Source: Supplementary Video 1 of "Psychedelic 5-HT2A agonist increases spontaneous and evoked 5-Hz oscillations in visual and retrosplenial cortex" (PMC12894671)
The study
The authors use widefield voltage imaging through a thinned skull in awake, head-fixed mice on a treadmill. They ask how a serotonergic psychedelic (5-HT2A receptor agonist, DOI or TCB2) affects spontaneous and visually evoked cortical activity.

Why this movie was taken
It compares responses to a brief moving grating in one experiment, before (left) and after (right) agonist injection (TCB2, according to the matching figure). Pyramidal neurons express a genetically encoded FRET voltage indicator; haemodynamic signals were removed. Each side is a mean across trials (N=30). Top: voltage maps of the dorsal cortex, both hemispheres, with Allen Mouse Brain Atlas outlines; red and blue mark opposite voltage changes, but there is no colour bar and the sign is not stated. Primary visual cortex (V1, green) and retrosplenial cortex (RS, pink) are outlined in the right hemisphere. Bottom: mean signal in each region; the whole trace is always shown and a vertical line marks the current time. The printed clock runs from -1 s to 1.5 s; in the paper's figures stimulus onset is time zero. No scale bar.

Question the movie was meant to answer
How does voltage in V1 and RS change over time around the visual stimulus, and does it differ before and after the agonist?

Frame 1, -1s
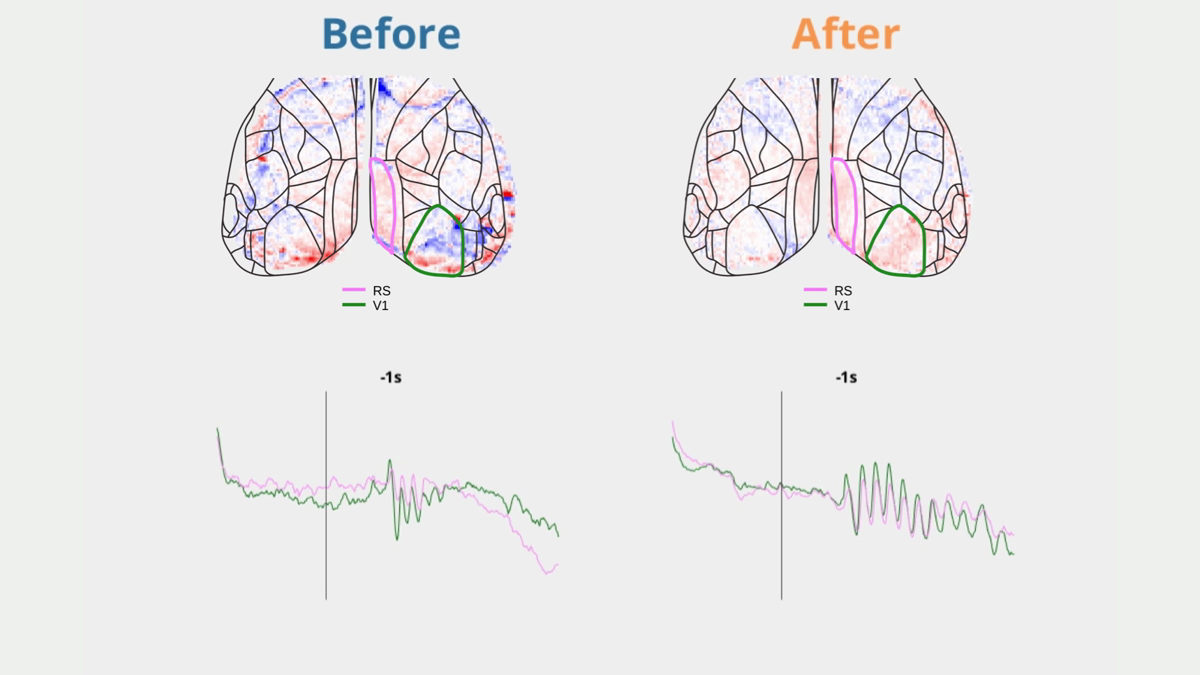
The system is the dorsal cortex of an awake mouse, where pyramidal neurons carry a FRET voltage indicator. The signal therefore reports the summed membrane potential of local populations, mostly superficial somata and dendrites, rather than single spikes. V1 receives retinal signals through the thalamus. Retrosplenial cortex (RS), along the midline, exchanges input with visual areas, some of it direct (PMC10082791), and is known to link vision with navigation and memory. Pyramidal neurons, notably in layer 5, carry 5-HT2A receptors, whose Gq signalling changes their excitability. The experiment asks how activating these receptors alters the voltage response to a brief grating.

At -1 s the cortex is still at its pre-stimulus baseline. Before the agonist, V1 holds a patchy mixture of opposite voltage deflections; afterwards it shows a weak, fairly uniform one. Both V1 and RS traces drift with only small fluctuations at the time marker. This does not mean the neurons are silent: averaging 30 trials cancels ongoing activity that is not locked to the stimulus. A single frame cannot say whether the patches are its residue, noise or a local offset.

The traces, drawn in full, already show what lies ahead: a few rhythmic cycles before the agonist and a much longer train after it, in both regions, somewhat larger in V1.

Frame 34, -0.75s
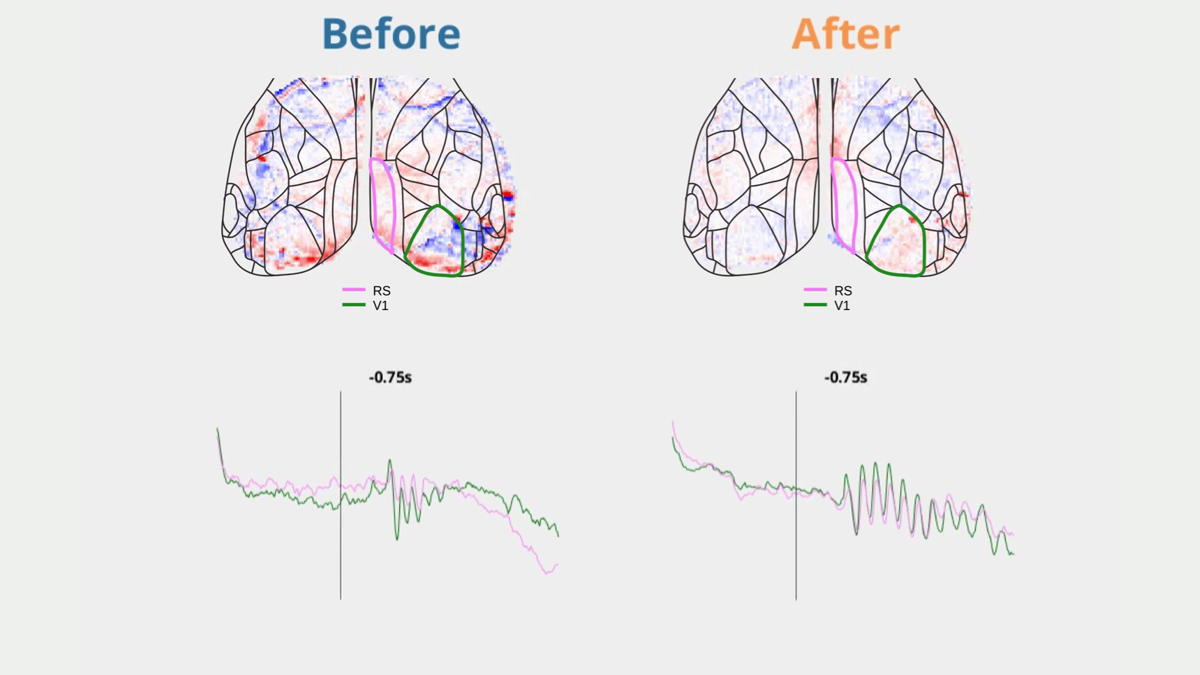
The cortex is still at its pre-stimulus baseline, and neither V1 nor RS makes a sustained change in either condition. Tissue along the midline, including RS, briefly shifts in one direction before the agonist and RS shifts weakly in the other after it, then the larger shift returns within about 0.15 s. With no stimulus to drive it, this is probably spontaneous activity left over in the average, though vessel pulsation or movement could also contribute, so it says little about the drug.

The patches in V1 before the agonist strengthen and weaken but keep their positions almost exactly over 250 ms. A pattern this fixed fits a slow local offset, perhaps from imperfect haemodynamic correction, better than leftover ongoing activity or noise. After the agonist, V1 keeps its weak, fairly even offset and its trace stays nearly flat, so the averages show no stimulus-locked rhythm in advance of the grating. Rhythms with random phase across trials would be averaged away.

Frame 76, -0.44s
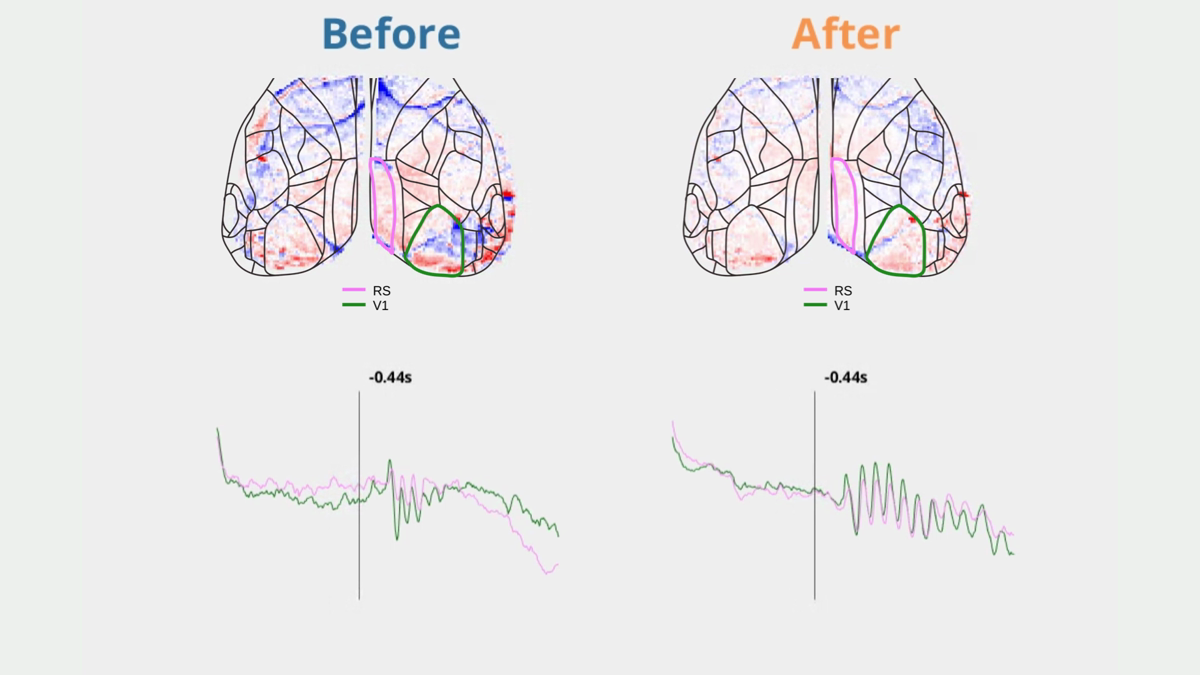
The cortex is still waiting for the grating, and V1 and RS show no sustained shift in either condition. After the agonist, visual cortex in the opposite hemisphere drifts weakly from one sign to the other, ending close to that of the outlined V1. With no stimulus present, this is probably slow spontaneous or residual signal shared by the two sides.

Before the agonist, the V1 patches still hold their positions, which again favours a local offset over travelling activity. The strongest flickers lie along the frontal midline, the posterior medial edge and a thin curved line across frontal cortex that crosses area borders. That layout suggests large surface vessels and the midline sinus, so pulsation or movement left after haemodynamic correction now seems likelier than neuronal voltage for these brief midline changes.

From the marker's speed, the coming rhythm drawn in the traces runs at roughly 5 cycles per second before the agonist and 4 after it, and its large swings begin near time zero, as expected if the grating triggers it.

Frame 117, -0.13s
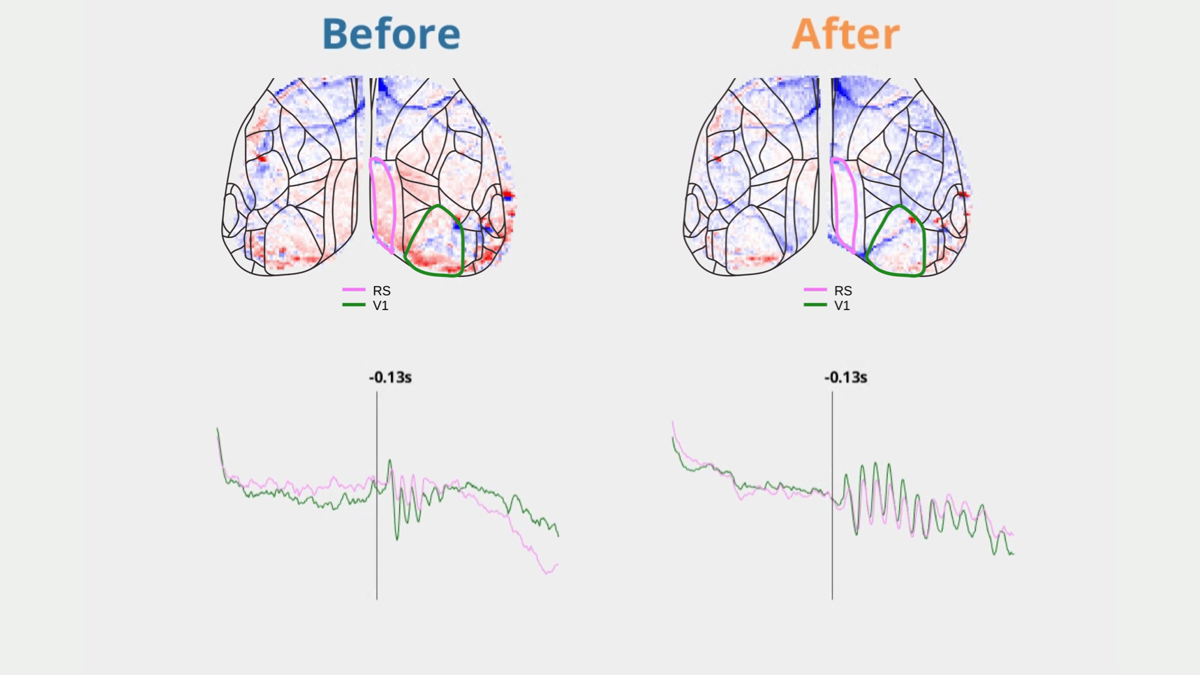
The grating has not yet appeared, but the cortical baseline is moving, in opposite directions in the two conditions. Before the agonist, V1 joins RS and the areas between them in one shared deflection, strongest near -0.2 s and then easing; its trace climbs toward that of RS and partly falls back. After the agonist, much of both hemispheres drifts weakly the other way, and both traces sag slightly.

The central V1 patch of opposite sign pales as this shift passes, but the relative pattern of strip, spots and centre hardly changes. A broad shift is therefore being added to a fixed local offset, and the offset itself persists. Because these shifts precede time zero, they are unlikely to be visual responses. Slow fluctuations in brain state that survive averaging could produce them, as could anticipation if trials were regularly timed. The frontal midline and vessel-like lines, one now crossing V1 after the agonist, still suggest a haemodynamic residue. Neither trace yet shows the large rhythm, so the responses will start from different baselines.

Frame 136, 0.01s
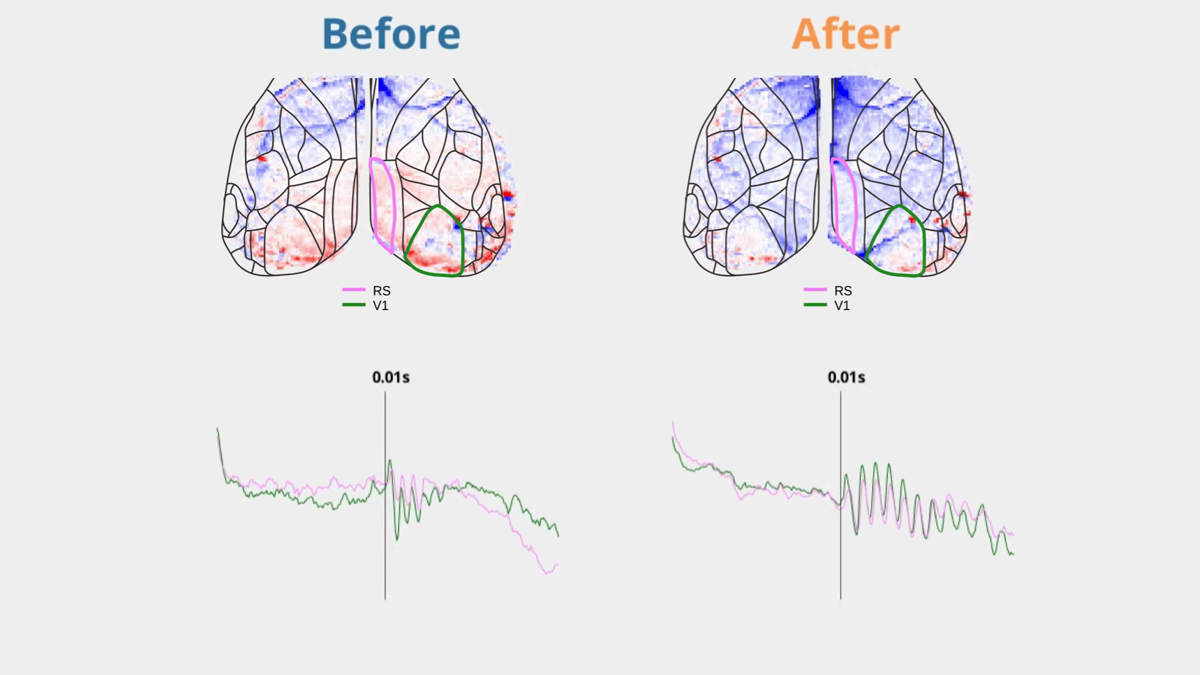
The cortex reaches stimulus onset with no established visual response. Retina and thalamus normally delay a mouse V1 response by several tens of milliseconds, so at 0.01 s grating-driven input should not have arrived. Before the agonist, RS and the areas beside it hold most of their shared deflection. The opposite-sign patch in central V1 returns, then thins as visual cortex in both hemispheres shifts toward RS's sign around zero.

After the agonist, the opposite drift deepens across both hemispheres to about -0.03 s, then eases in visual cortex while frontal midline tissue stays strongly deflected. Its breadth suggests a shared brain-state fluctuation, with some vessel-related residue, rather than retinotopic drive.

The V1 traces are just turning upward in both conditions, toward first peaks near 0.1 s, a plausible time for a visual response. A turn this early could be baseline fluctuation, temporal smoothing or slight timing error, so it cannot yet be credited to the grating or the drug.

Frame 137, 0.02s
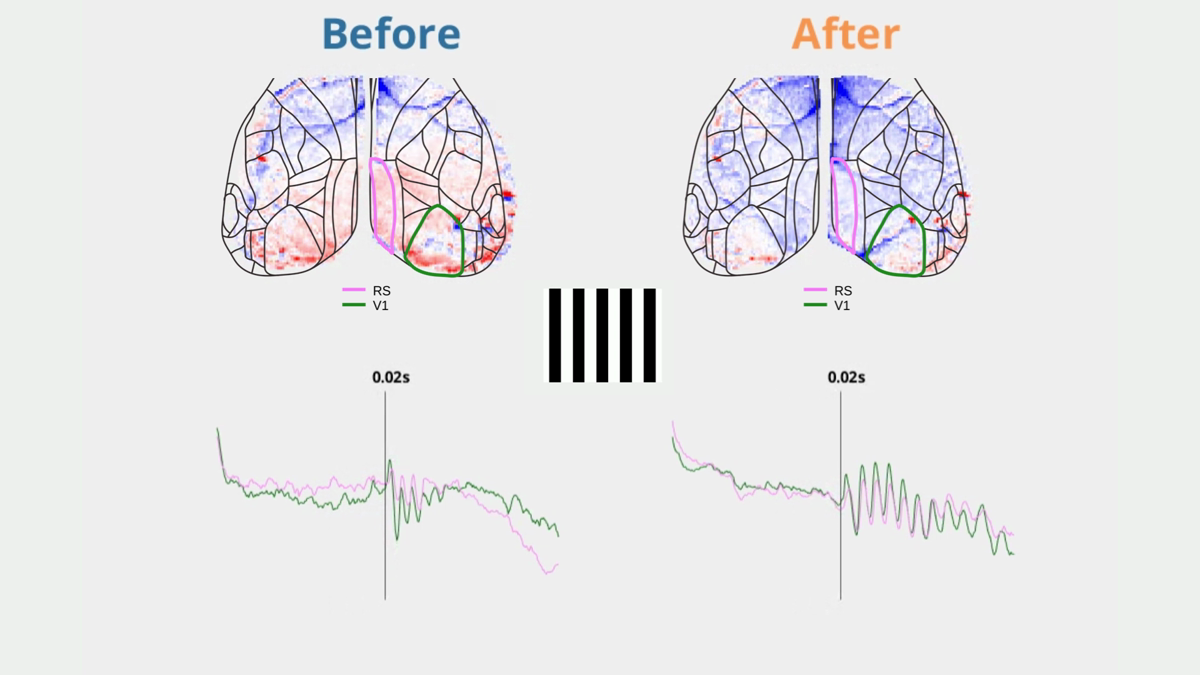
The grating marker now appears, so visual drive should be entering the system at the retina, but the cortex has not visibly answered. Both V1 and RS maps keep the patterns of 10 ms earlier: before the agonist, the deflection shared by RS and neighbouring areas persists, and after it, the opposite, weak deflection remains broad and strongest along the frontal midline. The small differences are no larger than frame-to-frame flicker.

This silence fits known physiology. Photoreceptors, retinal circuits and the thalamic relay together take several tens of milliseconds to bring a contrast change to mouse V1, and the agonist's receptors on cortical pyramidal neurons would not be expected to shorten that path much.

The stimulus therefore meets two different cortical baselines. The upturn in the V1 traces starts around or before the marker's appearance, which strengthens the case that its earliest part is baseline fluctuation, smoothing or timing error rather than a response to the grating.

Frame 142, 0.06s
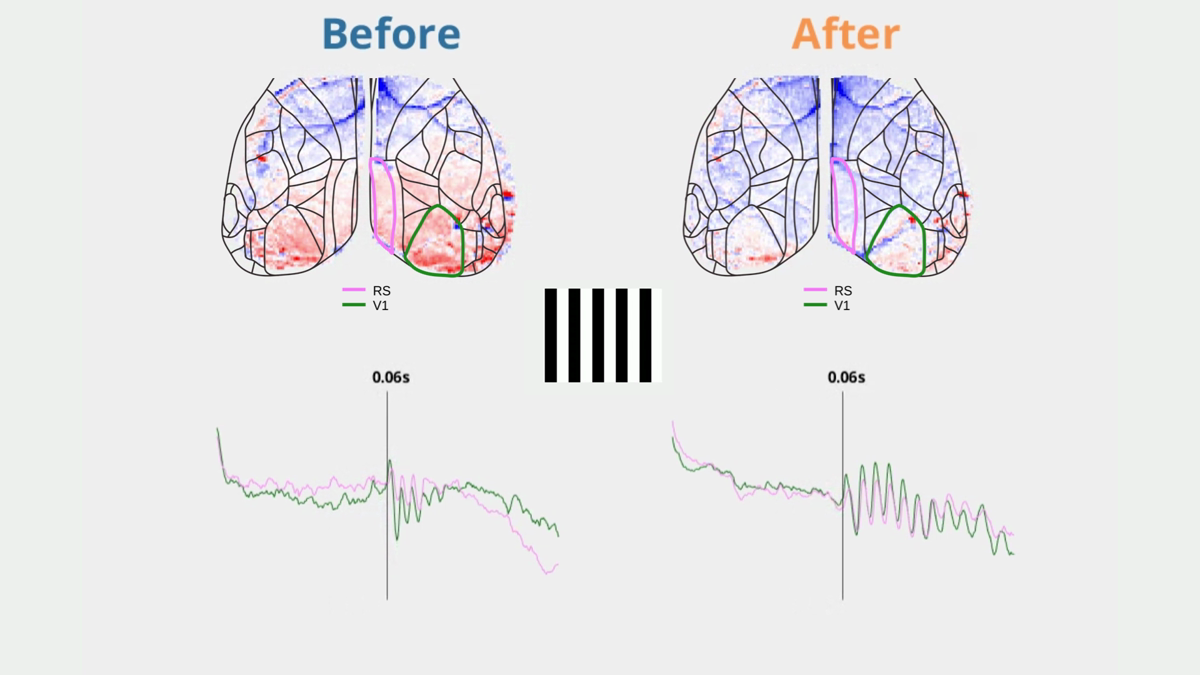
V1 is now beginning its response to the grating, most clearly before the agonist. From about 0.03 s, the central part of V1, which had been pale, fills with one sign of deflection and strengthens steadily to 0.06 s. Visual cortex in the opposite hemisphere does the same, while RS barely changes. This confinement to visual areas, with a sustained rise at about the known latency, fits thalamic input depolarising V1 pyramidal neurons. The deflection is therefore probably depolarisation, though the sign is not given. Stimulus light reaching both eyes could explain the two-sided response, with callosal input possibly contributing.

After the agonist, V1 moves the same way more faintly, losing its opposite deflection and turning weakly positive in the presumed depolarising direction. It started from a lower baseline, so its paler map does not by itself show a weaker response. Both V1 traces are still in their first upswing, so the drug's main difference, the long rhythm, has not yet emerged.

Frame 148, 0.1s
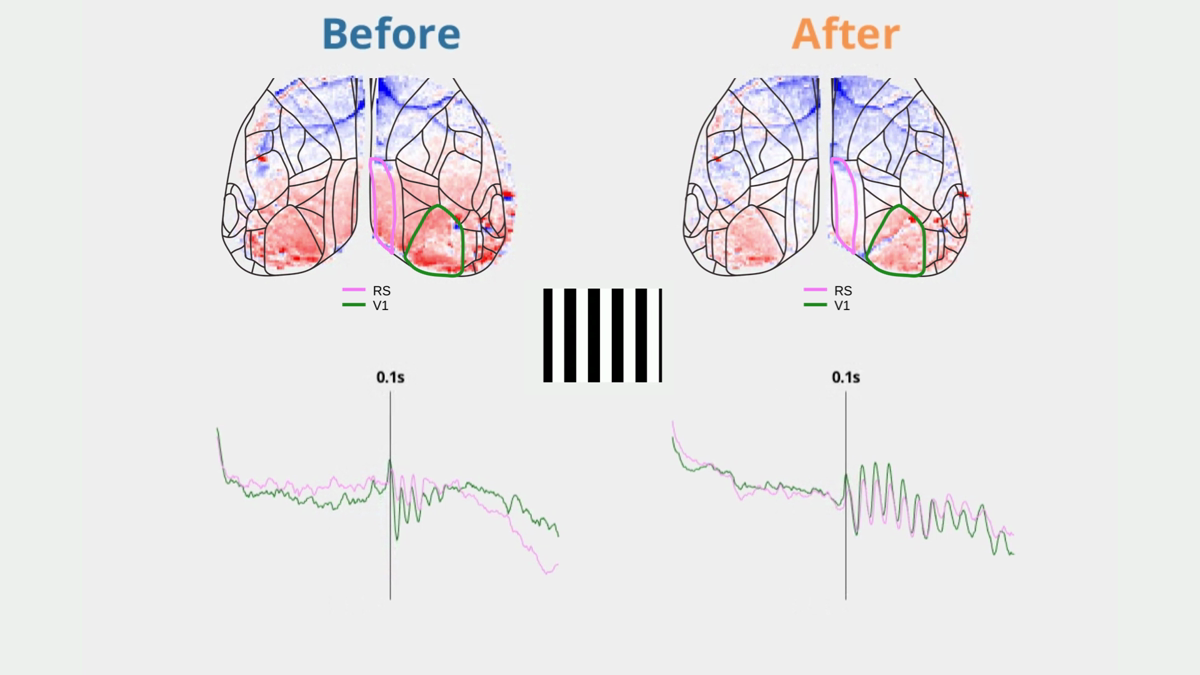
V1 reaches the crest of its first response to the grating in both conditions. Before the agonist, the deflection strengthens until about 0.08–0.09 s and then starts to pale in central V1, so depolarisation, if that is the sign, is probably giving way to inhibition or falling thalamic drive. After the agonist, V1 changes from nearly neutral to clearly deflected, cresting at about 0.09 s, as does visual cortex in the opposite hemisphere.

The response also widens. Areas between V1 and RS strengthen before the agonist; after it, the opposite deflection fades across posterior cortex, leaving RS near neutral. V1 outputs through higher visual areas could carry this spread, although thalamic pathways may contribute. Frontal midline tissue keeps its deflection, as expected if that is largely residue.

The first V1 peak reaches a lower level after the agonist, but it started lower: the climb from stimulus onset is similar, perhaps slightly larger. The drug therefore neither clearly enlarges nor suppresses the initial visual volley here. In other work, systemic 5-HT2A activation reduced evoked visual responses (reviewed in PMC11401874), which this average does not show at the population voltage level.

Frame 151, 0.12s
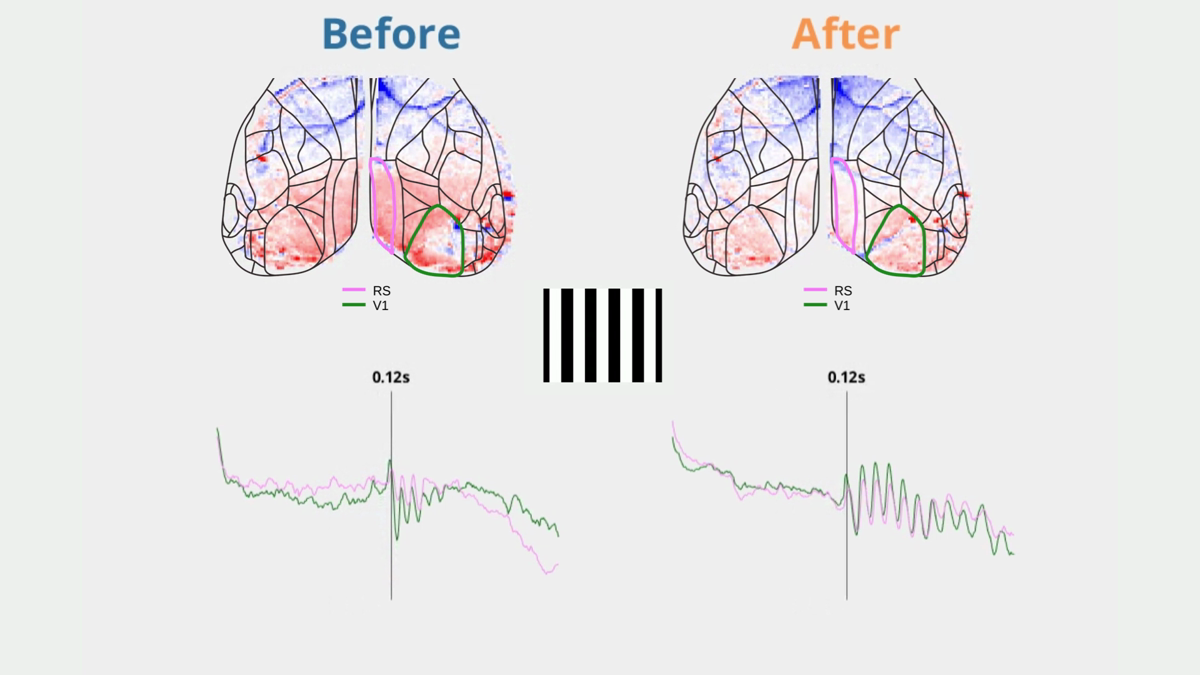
V1 is now leaving the crest of its first response while the grating is still moving, so the fall is not caused by the stimulus ending. Before the agonist, central V1 pales steadily between 0.1 and 0.12 s, and visual cortex in the opposite hemisphere weakens too. Its posterior strip stays strong, consistent with the fixed local offset seen earlier. Known candidates for such a quick reversal are local inhibition, for example from parvalbumin interneurons, and falling thalamic drive; voltage maps alone cannot separate them.

RS and the areas between it and V1 hold their deflection as V1 declines, so the response is shifting toward the midline. This fits later input through higher visual areas or thalamus, although RS began from a raised baseline.

After the agonist, V1 pales only slightly and RS moves from near neutral to faintly deflected. V1's decline therefore seems slightly later there, but 20 ms is too short to call this a drug effect.

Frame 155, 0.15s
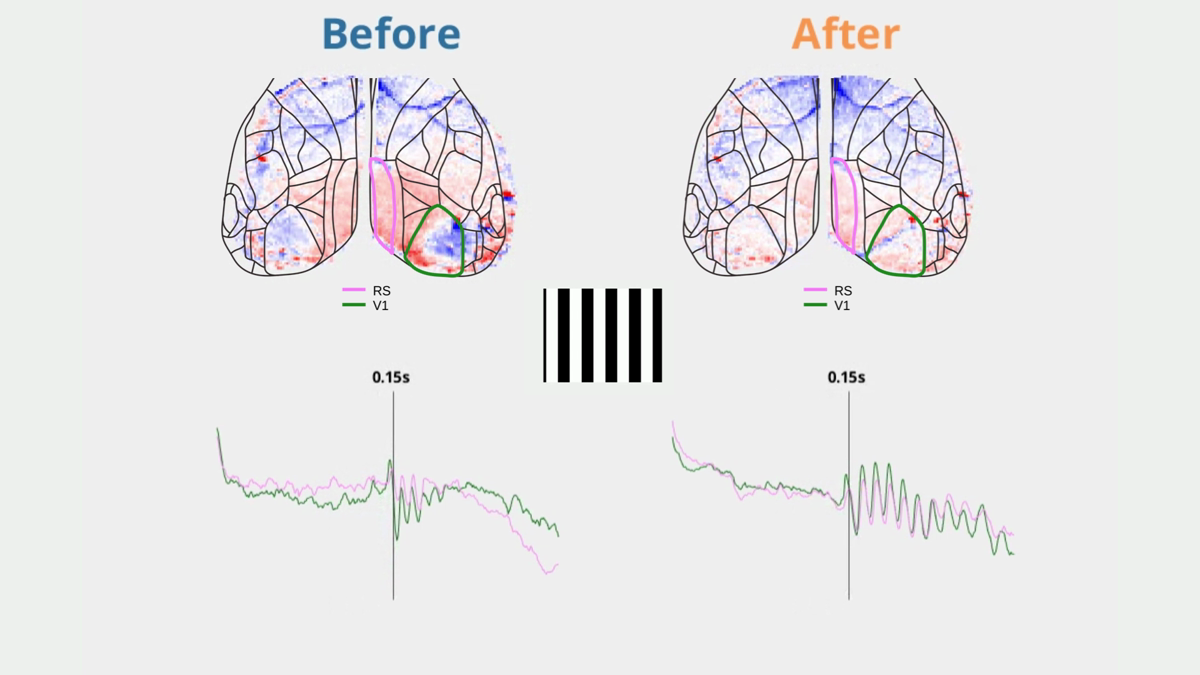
V1 before the agonist now swings past baseline into the opposite state. The reversal spreads from the centre and lateral edge between 0.13 and 0.15 s, and visual cortex in the opposite hemisphere follows. If the first deflection was depolarisation, this is a net hyperpolarisation. Feedforward inhibition, potassium conductances and a pause in thalamic drive could all contribute. Because both hemispheres reverse, a purely local artefact is unlikely, although V1's posterior strip still keeps its offset.

RS and the areas between it and V1 stay deflected as V1 reverses, weakening only slightly. The two regions are therefore out of step, as expected if RS receives its visual signal later through other areas or thalamus.

After the agonist, V1 only pales toward neutral, without a clear reversal. The traces also place its first trough later than before the drug, which strengthens the earlier hint of a delayed decline. Prolonged excitation or slower inhibition under 5-HT2A activation might explain it, but baselines differ and this is one experiment.

